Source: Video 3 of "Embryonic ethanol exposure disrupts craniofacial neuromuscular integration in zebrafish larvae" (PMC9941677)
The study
The authors raise zebrafish embryos in ethanol and use transgenic lines to examine skeleton, muscle, tendon and motor nerves of the head, and how these tissues fit together.

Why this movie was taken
It is one of two time-lapses of early cranial nerve growth, one of an untreated embryo and one of an embryo exposed to 1% ethanol from 6 hpf (hours post fertilization). The file has no treatment label; from the file order this is probably the ethanol-exposed embryo, but that is not certain. The embryo is sox10:Kaede;isl1:RFP: isl1:RFP (shown white) marks branchiomotor neurons; sox10:Kaede (green) is the line used to label the branchial cartilages. The live, anaesthetised embryo is mounted laterally at 28.5°C. Single panel. Confocal z-stacks were taken every 12 min from 24 hpf, stated to run until 48 hpf; the 62 frames do not match that span at 12 min each, so the time per frame is unsure. Scale bar length is not stated for the movie.

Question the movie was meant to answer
How do the trigeminal (n.V) and facial (n.VII) nerves extend towards the mandibular and hyoid arches over this period, and does their routing differ with ethanol?

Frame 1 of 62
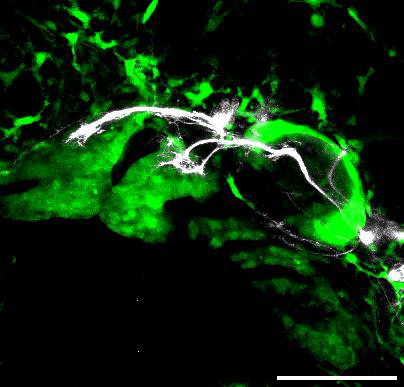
The developing jaw's motor wiring is being laid down here: branchiomotor neurons in the hindbrain send axons to the pharyngeal arches, where mesodermal cores will form muscle and the surrounding neural crest will form cartilage. In zebrafish, trigeminal axons (n.V) supply the mandibular arch and facial axons (n.VII) the hyoid arch. Growth cones read cues from the arch tissue, so ethanol could alter routing through the neurons, their targets or both.

Both nerves have already reached their arches. The sox10:Kaede-labelled crest forms separate mandibular (most anterior) and hyoid masses, with smaller posterior arches behind, while Kaede also outlines the otic vesicle. The isl1:RFP-labelled n.V arches forward as a thick bundle and frays into fine processes at the dorsal mandibular arch, a few filaments running farther ahead. n.VII splits into two strands that rejoin in a ragged plexus on the dorsal hyoid arch, with tips that look exploratory. Its trunk extends back across the otic vesicle in projection, probably reflecting axons of facial neurons that, in zebrafish, migrate caudally in the hindbrain. Thinner axons below the vesicle are probably glossopharyngeal, preceded by an elongated Kaede-positive cell, possibly crest or glial. One frame cannot show whether this routing is abnormal.

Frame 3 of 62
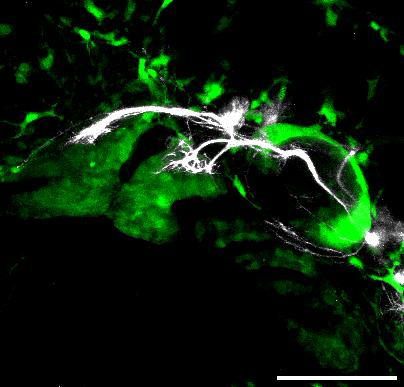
The facial growth cones are sampling the hyoid arch more than they are advancing through it. The two n.VII strands hold their course, but the isl1:RFP plexus where they meet opens into more distinct fine branches, with tips fanning forward and dorsally over the arch. Actin-driven filopodia and short collaterals probably probe for muscle-precursor and crest cues here, with only some branches later stabilised.

The n.V ending stays at the dorsal mandibular arch as a denser brush, probably because following axons are catching up with the pioneers. One thin process still runs far ahead along the arch's dorsal edge. Another fine one, only faint at frame 1, now shows more clearly, descending from the n.V bundle to just above the facial plexus; it is too weak to call misrouting. Dorsal to n.V, the branched Kaede-positive cells change shape and position, consistent with motile crest derivatives. Arch Kaede dims without the arches changing form, so bleaching or focus drift is likelier than crest loss. Nothing yet separates ethanol-altered from normal routing.

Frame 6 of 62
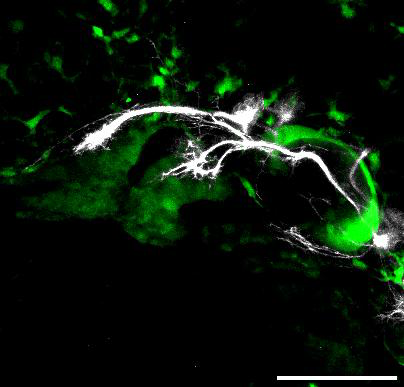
The facial nerve is starting to turn exploration into a preferred path. In its isl1:RFP plexus, the open mesh on the dorsal hyoid arch gathers into thicker strands, and one forward-pointing branch becomes stout and gains a little ground while the fine dorsal tuft persists. Follower axons probably bundle onto a stabilised branch as microtubules invade it, though brighter overlap in projection could look similar. The n.V brush thickens and edges slightly into the mandibular arch; its lone pioneer process holds its course.

Near the hindbrain exit, strands of n.V now separate and meet the n.VII trunk; slight tissue rotation could expose this, so it is not evidence of misrouting. Glossopharyngeal axons below the otic vesicle develop a branched knot, suggesting local sampling there too.

Arch Kaede has fallen to less than half its first level. The ventral otic wall stays bright, but it starts out saturated, so this does not show a loss specific to the arches. Bleaching or focus is the simplest cause; dilution after sox10 downregulation in arch crest, known from other work, could contribute.

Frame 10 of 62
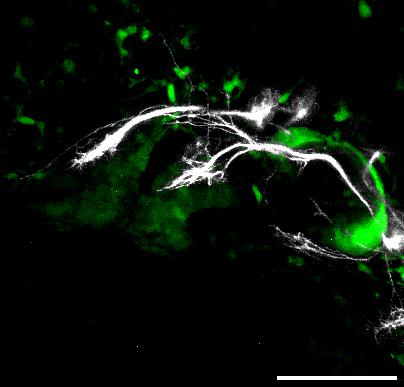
The facial nerve is committing to its forward path: over the hyoid arch, the open isl1:RFP mesh condenses into a tapered bundle whose tip moves forward and ventrally, even though the tissue around it drifts backward. This strengthens the case for axons fasciculating on a favoured route. The rear n.VII strand looks thinner by comparison, while the dorsal tuft spreads into a rounded lace of fine branches, so local search continues beside extension. The tuft's targets are probably muscle precursors, which are unlabelled here.

The n.V brush also pushes ventrally into the mandibular arch as a compact, short-whiskered front. Beneath it, fine fascicles that converge on the n.VII trunk at its branch point now run forward almost parallel to n.V; they could be late trigeminal axons on a separate track or facial axons crossing toward n.V.

The thin process I described as descending from n.V now appears to continue dorsally past it, so it may only cross the nerve in projection. Without the paired embryo, neither this nor the loose fascicles indicates ethanol misrouting.

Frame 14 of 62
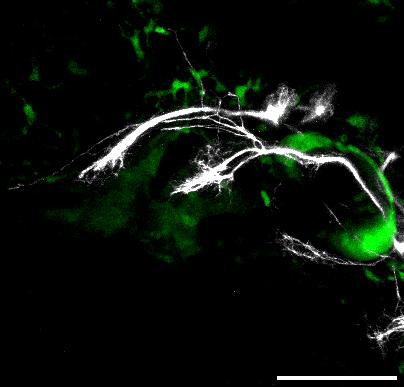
N.V is now extending and broadening at once, while n.VII is mainly broadening. After allowing for backward tissue drift, the n.VII tip hardly gains ground, but its isl1:RFP bundle thickens and the rear strand's end drops short ventral twigs. The n.V ending still moves forward and ventrally over its arch, by about a tenth of the scale bar, and sprouts short branches along its ventral side, probably growth cones and collaterals sampling muscle precursors.

Thin axons reach farthest: the lone n.V pioneer extends against the drift, and the loose fascicles below n.V lengthen alongside it. Because these fascicles join the n.VII trunk at the rear, a facial origin remains as possible as a trigeminal one.

Near the nerve exits, a fine collateral rises past n.V, arches forward to meet the descending thread, then shows a narrow gap there, through retraction or weak signal. The dorsal process now also meets n.V by a stem of its own, so my single crossing-fibre reading looks doubtful.

A compact Kaede-positive cell moves quickly toward n.V, slows beside it, then disappears from view; it could be migrating crest or a phagocyte carrying Kaede debris.

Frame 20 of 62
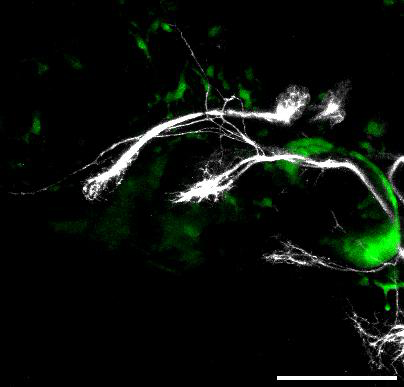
The facial nerve is trading broad search for local branching, while n.V keeps extending. Over the hyoid arch, the dorsal isl1:RFP lace dims to a faint mesh while the two n.VII strands draw together into a compact, short-spiked ending that barely advances, probably through withdrawal of unsupported branches and bundling of the rest, though tilt could add to this. n.V gains ventral ground over its arch at least as fast as before; its side twigs then curl back and its tip rounds into loops, as when growth cones slow near a target.

The loose fascicles now reach n.V and appear to continue on the pioneer's route, which thickens behind the tip, so followers are probably joining it. The arching collateral is fully linked to the descending thread and stays so, and a fine strand also joins it to the dorsal process.

Farther back, glossopharyngeal axons extend forward and probable vagal axons expand into a larger arbor, so posterior nerves remain in active growth. Ethanol's role stays unresolved.

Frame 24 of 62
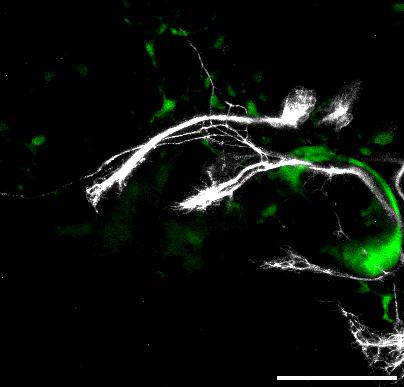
The n.V and n.VII endings are holding their ground while still testing the arch ahead. Each sends one long, thin process beyond its tip, ventrally from n.V and forward and down from n.VII, then withdraws most or all of it. These probes probably found no adhesion strong enough to stabilise microtubules, although part of each could have left focus. Behind them, the isl1:RFP bundles consolidate: n.VII's two strands lie closer and its fringe smooths, while one dorsal side branch thickens into a stub, a candidate for a retained collateral.

Real extension continues elsewhere. The n.V pioneer grows out of view despite backward drift, and its proximal route thickens, supporting follower recruitment. Glossopharyngeal strands bundle behind an advancing tip, and probable vagal axons send a fine process forward from a sturdier arbor.

The arching collateral keeps its connections, so this crossover looks persistent, but without the paired embryo it cannot be attributed to ethanol.

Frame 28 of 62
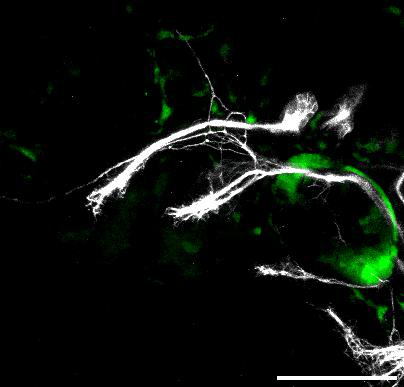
The two main nerves now differ: n.VII resumes slow forward growth over the hyoid arch, while n.V's shift only matches tissue drift, so it remains stalled over its mandibular target. The n.VII tip splits from a compact taper into several blunt isl1:RFP fingers with short loops, probably individual growth cones defasciculating to sample muscle precursors.

Between the nerves, the loose fascicles draw into a stouter strand where they meet n.VII, and the link between the arching collateral and dorsal process strengthens. Axon zippering or followers could explain both. The fine thread descending from these fascicles approaches n.VII's dorsal fringe, but contact is uncertain in projection.

The pioneer's proximal route now looks thinner, weakening my follower-recruitment reading, although focus could contribute.

Posteriorly, the glossopharyngeal ending condenses with little advance, while the probable vagal process thickens and reaches forward, suggesting stabilisation of the earlier probe. Ethanol's effect remains unresolved.

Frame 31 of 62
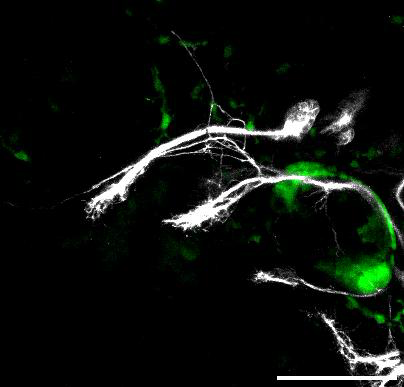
The facial nerve is investing in both reach and breadth: allowing for ventral tissue drift, its tip gains a little ground over the hyoid arch, while the blunt fingers fill into a dense ending and a looped isl1:RFP fringe spreads along the ventral strand. This is probably local collateral sprouting among muscle precursors. n.V moves only with the tissue, so it stays stalled.

The pioneer's proximal route thickens again to about the level of the n.V tip, which revives follower recruitment and suggests the earlier thinning was partly focus. The dorsal process also lengthens away from the arches, against the drift; its target is unknown.

Where n.VII crosses the otic vesicle, a small tuft enlarges and joins a previously separate thread below. The thread's far end barely advances, so the link may have become visible rather than newly grown. These could be octavolateral efferents, which in zebrafish exit with facial axons.

The fascicle thread briefly appears to reach n.VII but fades, so contact remains unproven.

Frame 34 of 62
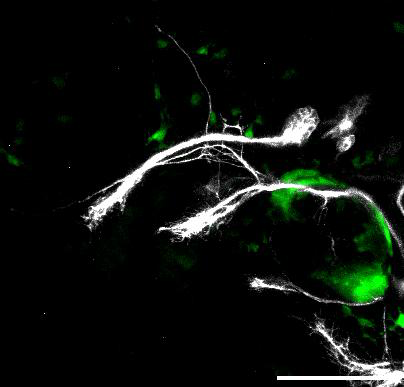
Fine branches between the nerves come and go while the main routes hold. The isl1:RFP link from the arching collateral to the dorsal process thins and drops out of view, leaving a short spur on a collateral whose crossbar has thickened. Withdrawal of an unsupported branch and a dip in focus fit equally well, so this need not be pruning. The dorsal process itself keeps growing away from the arches against tissue drift, so its growth does not seem to depend on that link.

n.VII gains little ground beyond drift; its strands draw closer, its looped ventral fringe becomes finer whiskers and its earlier dorsal stub fades, consistent with local branch turnover. n.V remains stalled, while the pioneer route now separates from it farther distally, probably by zippering onto the main bundle.

The fascicle thread again reaches n.VII's dorsal fringe, ending in a small swelling, but projection still prevents proof of contact. The tuft over the otic vesicle thickens proximally and loses its ventral link, through retraction or focus.

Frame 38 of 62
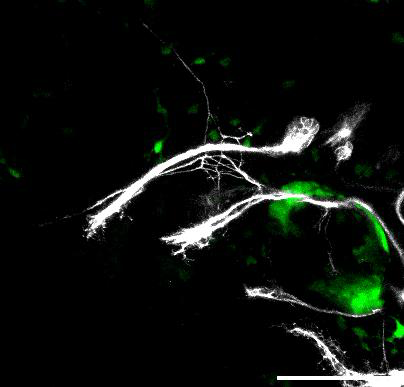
The facial nerve is redirecting growth ventrally into the hyoid arch. Its forward tip moves only with ventral tissue drift, but a loop on the ventral side of the isl1:RFP ending opens into a prong, which then outgrows the drift and sprouts twigs. This is probably collateral growth toward muscle precursors still without a motor branch. n.V remains stalled.

Posterior nerves are catching up: the probable vagal arbor gathers into a sturdy branch that bends forward and advances quickly, while glossopharyngeal axons advance slightly and loosen into a small mesh behind the tip.

The arching collateral grows a backward spur with a swollen, growth-cone-like end, and its link to the still-extending dorsal process is visible again, so that link had probably dimmed rather than been lost. The otic tuft's ventral link returns too, again favouring focus or brightness over retraction. The fascicle thread thickens but stops short of n.VII, weakening the case for contact. Ethanol's role remains unresolved.

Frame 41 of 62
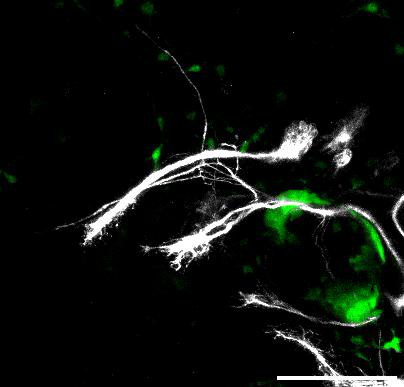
The facial nerve is now growing in two directions at once. A thin isl1:RFP process leaves its forward tip, outpaces the drift and ends in a small, growth-cone-like swelling, while the ventral prong gains a little ground and curls into loops, as if slowing to sample. The forward tip I described as only drifting has resumed extension, probably led by a pioneer.

n.V remains stalled and loses side twigs, but its pioneer route becomes sturdy well beyond the main ending, strengthening the case for followers joining.

Near the exits, the arching collateral's backward spur and its link to the dorsal process both fade, leaving a smooth arch; either could be retraction or dimming, since this link has dropped out and returned before. The dorsal process thickens and still lengthens. The fascicle thread briefly reaches n.VII, then breaks up and fades, arguing against a stable connection.

Probable vagal axons keep advancing, while the glossopharyngeal tip fans into fine filaments with little gain. Ethanol's role stays unresolved.

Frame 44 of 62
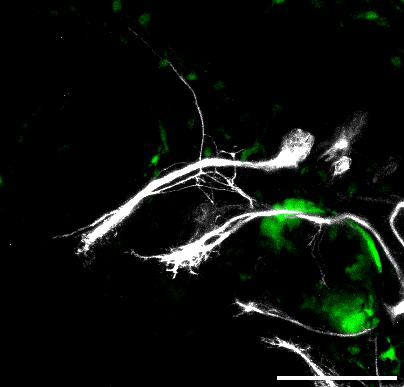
The facial nerve now puts its forward reach into one pioneer while its ventral side branches out in place. The process leaving the n.VII tip clearly outgrows the tissue drift, and its base looks sturdier, probably because followers are joining it. The ventral prong only keeps pace with the drift: its loops open into splayed isl1:RFP twigs and a second short prong forms behind it, consistent with growth cones dividing into collaterals among muscle precursors.

n.V and its pioneer move only with the tissue. The probable vagal axons also stop gaining ground, and the glossopharyngeal filaments draw back into a narrower tip, so the posterior catch-up has paused.

Between the main nerves, the arching collateral regains a backward spur, now from a small knot, and a fine thread again runs toward the dorsal process. Its return favours intermittent detection or repeated probing over lasting loss. The fascicle threads converge to a point short of n.VII, still without proven contact. None of this isolates an ethanol effect.

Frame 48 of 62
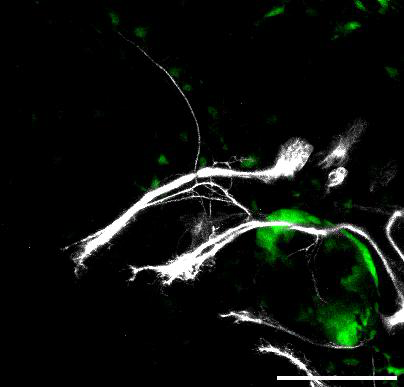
The facial nerve is consolidating what it has gained. After allowing for ventral drift, its forward pioneer no longer advances, but the isl1:RFP shaft thickens and its tip forks, probably as followers arrive and the leading growth cone pauses to choose a path. The splayed ventral twigs gather into a compact, looped ending without gaining ground. A new side branch rises from n.VII's dorsal edge, close to where the fascicle thread had been ending; it is not the earlier dorsal stub, which lay farther along the nerve and had already faded.

n.V starts to edge ventrally beyond the drift, behind fine whiskers and a dim brush below its tip, so its long stall may be easing; its pioneer's visible end shortens, through retraction or focus. Glossopharyngeal axons resume clear forward growth, whereas probable vagal axons only keep pace with the tissue.

Between the nerves, loose fascicles zipper into a smoother arch. The arching collateral's riser thins and its knot on them disappears, as its backward spur lengthens, suggesting remodelling. The fascicle threads no longer converge, further weakening a stable n.VII connection. The otic tuft sends a new branch forward. No change is specific to ethanol.

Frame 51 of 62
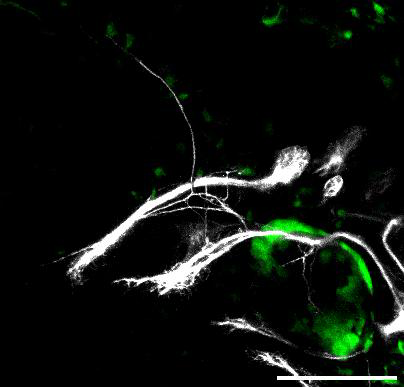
The trigeminal nerve is extending again, while the facial pioneer mostly holds its place. Below n.V's bright tip, the dim isl1:RFP brush grows ventrally beyond the tissue drift, so the easing of its stall continues, though some of the brush may be entering the imaged depth. n.VII's forked pioneer only keeps pace with the tissue until the last frame of the interval, when its upper prong stretches forward and its lower prong shortens to small ventral spurs. One growth-cone branch may be winning over the other, but a single frame cannot show that the loser is lost. The compact ventral ending only drifts, though its twigs keep changing. The faint end of n.V's pioneer comes and goes, so its true length is uncertain.

Between the nerves, the descending fascicle thread nears n.VII's dorsal tuft stepwise and now meets it without a visible gap, reviving possible contact, although overlap in depth remains possible. The arching collateral's riser becomes distinct again, so its earlier thinning was not lasting loss. The otic tuft's forward branch persists and thickens. Glossopharyngeal axons gain slightly; probable vagal axons do not.

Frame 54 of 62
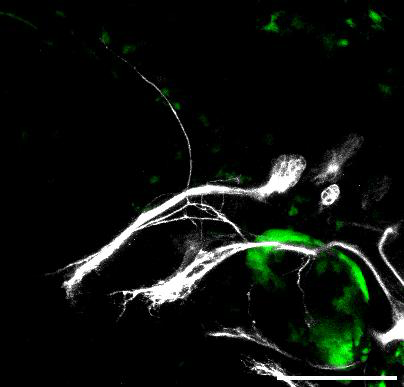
Both main nerves are now growing ventrally into their arches. n.VII's pioneer moves only with the forward and ventral tissue drift, but the lower prong of its fork reappears, loops, and becomes a ventral twig that lengthens most in the last frame, while the main ventral ending sends out another fine, curled process. These are probably new collaterals sampling muscle precursors, and neither is yet proven stable. n.V gains clearly on the drift: its dim isl1:RFP brush bends down from the bright shaft, so an elbow forms where the nerve had stalled, probably as axons turn deeper into the mandibular arch.

A beaded thread along the front of the otic vesicle, faint and intermittent in earlier frames, becomes distinct and ends near the glossopharyngeal nerve. It may be a glossopharyngeal collateral or a branch from n.VII; its brightening need not be growth. The otic tuft's forward branch fades as its descending branch strengthens.

The fascicle thread stays close to n.VII but dims at its lower end, so contact remains unproven. The arching collateral's riser fades above n.V, isolating its backward spur, through retraction or focus. Glossopharyngeal axons pause, whereas probable vagal filaments edge forward.

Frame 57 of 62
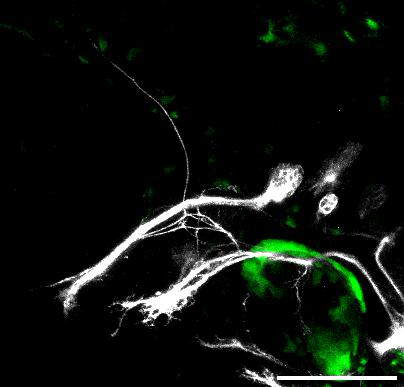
The facial nerve is filling in its hyoid target rather than reaching ahead. Its forward pioneer only follows the ventral tissue drift, but the new isl1:RFP twig behind its tip persists, lengthens slightly beyond drift and ends in a small swelling, so it is probably a stabilising collateral with an active growth cone. The main ventral ending sends down fine processes that withdraw, leaving a broad fringe of short loops, consistent with continued sampling among muscle precursors.

n.V gains a little more ventral ground below its new elbow. Above it, the backward spur is joined to n.V again, but by the front limb of the old arch, where the descending thread passes; the rear riser stays faint, so the arch has been remodelled rather than simply restored. Between the nerves, the fascicles draw into a knot near n.V, and their descending thread brightens down to n.VII's dorsal tuft, though depth overlap still leaves contact unproven.

The beaded thread along the otic vesicle breaks into separate beads, so its link to the glossopharyngeal nerve is unproven. Glossopharyngeal axons resume modest forward growth, and the dorsal process still extends. Nothing here isolates an ethanol effect.

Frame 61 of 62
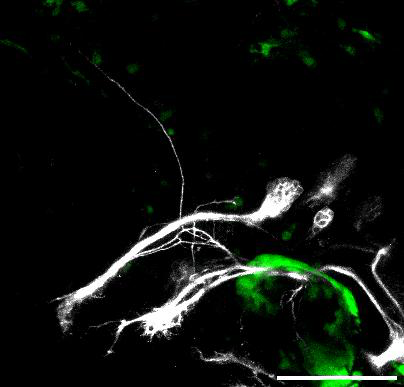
The facial nerve's leading branch now forks over the hyoid arch, so forward reach and ventral branching run together again. The isl1:RFP twig behind its tip keeps its end swelling, thickens at its base and gains slightly beyond the ventral drift, supporting a stabilised collateral. A thin process also leaves the fork and clearly outgrows the drift late in the interval, probably a renewed pioneer. The main ventral ending extends fine loops, then draws into a tighter, short-spiked cluster, consistent with continued branch turnover.

n.V's downward-bent ending fills out below its elbow but gains little further length, and its pioneer's visible end shortens, while a small collateral rises from its dorsal side. The backward spur smooths into a sturdier strand whose swollen end meets a rounding Kaede-positive cell, possibly crest or glia, though they may only overlap in depth.

The fascicle thread loses and regains its reach to n.VII, so contact remains unproven. The dorsal process still extends. Both main nerves have kept their routes, but without the paired embryo no ethanol effect can be assigned.

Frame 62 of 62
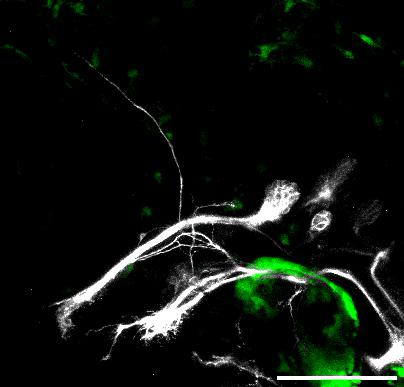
Both main nerves end the movie on the routes they had at the start, still sampling their arches. Beyond the usual ventral tissue drift, n.VII's twig gains only slightly, while its renewed pioneer and n.V's bent ending only keep pace. The main facial ending sprouts a denser fringe of fine isl1:RFP spikes, probably continued filopodial and collateral turnover among muscle precursors.

n.V's small dorsal collateral gathers into a compact, growth-cone-like tip, and a fine filament now rises above the backward spur, which keeps its swollen end against the Kaede-positive cell. A thread from n.V's proximal end, seen before only in short or broken pieces, now runs farther toward the RFP-positive cells behind it; it could be an axon from posterior trigeminal neurons, which in zebrafish join n.V, becoming visible rather than newly grown.

The fascicle thread still reaches n.VII's dorsal tuft without proof of contact. Gross n.V and n.VII routing is stable here. The paper's other time-lapse of the same line also shows fascicles between n.VII and n.V and a thin dorsal process, so such crossings alone do not mark ethanol.

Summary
Branchiomotor axons grow out to the arches, where growth cones test local tissue, keep some branches and withdraw others. Later axons probably follow the survivors. In control isl1:GFP embryos, too, n.VII puts out short protrusions that retract while the main bundle stays together (PMC4365483).

At the stated 12 min per frame the movie covers about 24–36 hpf; if it ends at 48 hpf, each frame is about 24 min. Both estimates are given below. The starting age is itself doubtful, because n.VII outgrowth in those controls began around 28 hpf and here n.VII is in its arch at frame 1.

By frames 6–14 (25–27 or 26–29 hpf), n.VII's open isl1:RFP mesh had condensed into a forward bundle, and n.V pushed ventrally until about frame 20. n.V then stalled to about frame 44 (33 or 41 hpf) before growing ventrally again and bending down at an elbow, by about a sixth of the scale bar by frame 60. n.VII kept remodelling: a ventral prong (frame 38), a forward pioneer (about 40–45), then a fork with a persistent ventral twig (54–62). Glossopharyngeal and probable vagal axons advanced in bursts. Kaede faded early, so later target contacts are inferred.

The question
This movie answers the first part. n.V arches forward to the mandibular arch, extends, stalls and then turns ventrally. n.VII crosses the otic region, sends two strands to the hyoid arch, bundles forward and later branches ventrally. Neither main nerve changes arch. Initial outgrowth from the hindbrain precedes frame 1 and is not seen.

The paper's other time-lapse, probably the untreated embryo by file order, shows the same overall routes. Its n.VII, measured from the branch point, also pauses mid-movie and then resumes, growing from about 0.6 to 1.1 scale-bar lengths against 0.65 to 1.25 here, so there is no sign of shorter extension in this embryo. Its n.VII is a single bundle rather than two strands, and its n.V tip dims late, so late n.V growth cannot be compared. One embryo of each kind, unlabelled and differently oriented, cannot establish an ethanol effect.

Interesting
Fine fascicles run from the n.VII branch point onto n.V (frames 20–62), and similar ones appear in the other embryo, so they are not peculiar to one treatment. They could be facial axons entering n.V or late trigeminal axons. Persistence is fairly certain; identity is not. Single-neuron labelling or photoconversion in the hindbrain, in several control and ethanol embryos, would trace them.

A lone axon leaves the n.V region dorsally and roughly doubles its visible length from frame 20 to 62, away from the arches. A shorter visible one is present in the other embryo. It could be a misrouted motor axon, or another isl1:RFP-positive axon that only crosses n.V. Growth is quite certain; origin, target and any difference between embryos are not. Deeper stacks, retrograde tracing and counts in siblings would help.

A tuft leaves n.VII over the otic vesicle and gains, loses and changes branches (frames 24–62). It might be octavolateral efferents seeking sensory targets, a tentative guess because focus may explain some changes. Labelling hair cells and sensory ganglia, then ablating these targets, would test it.

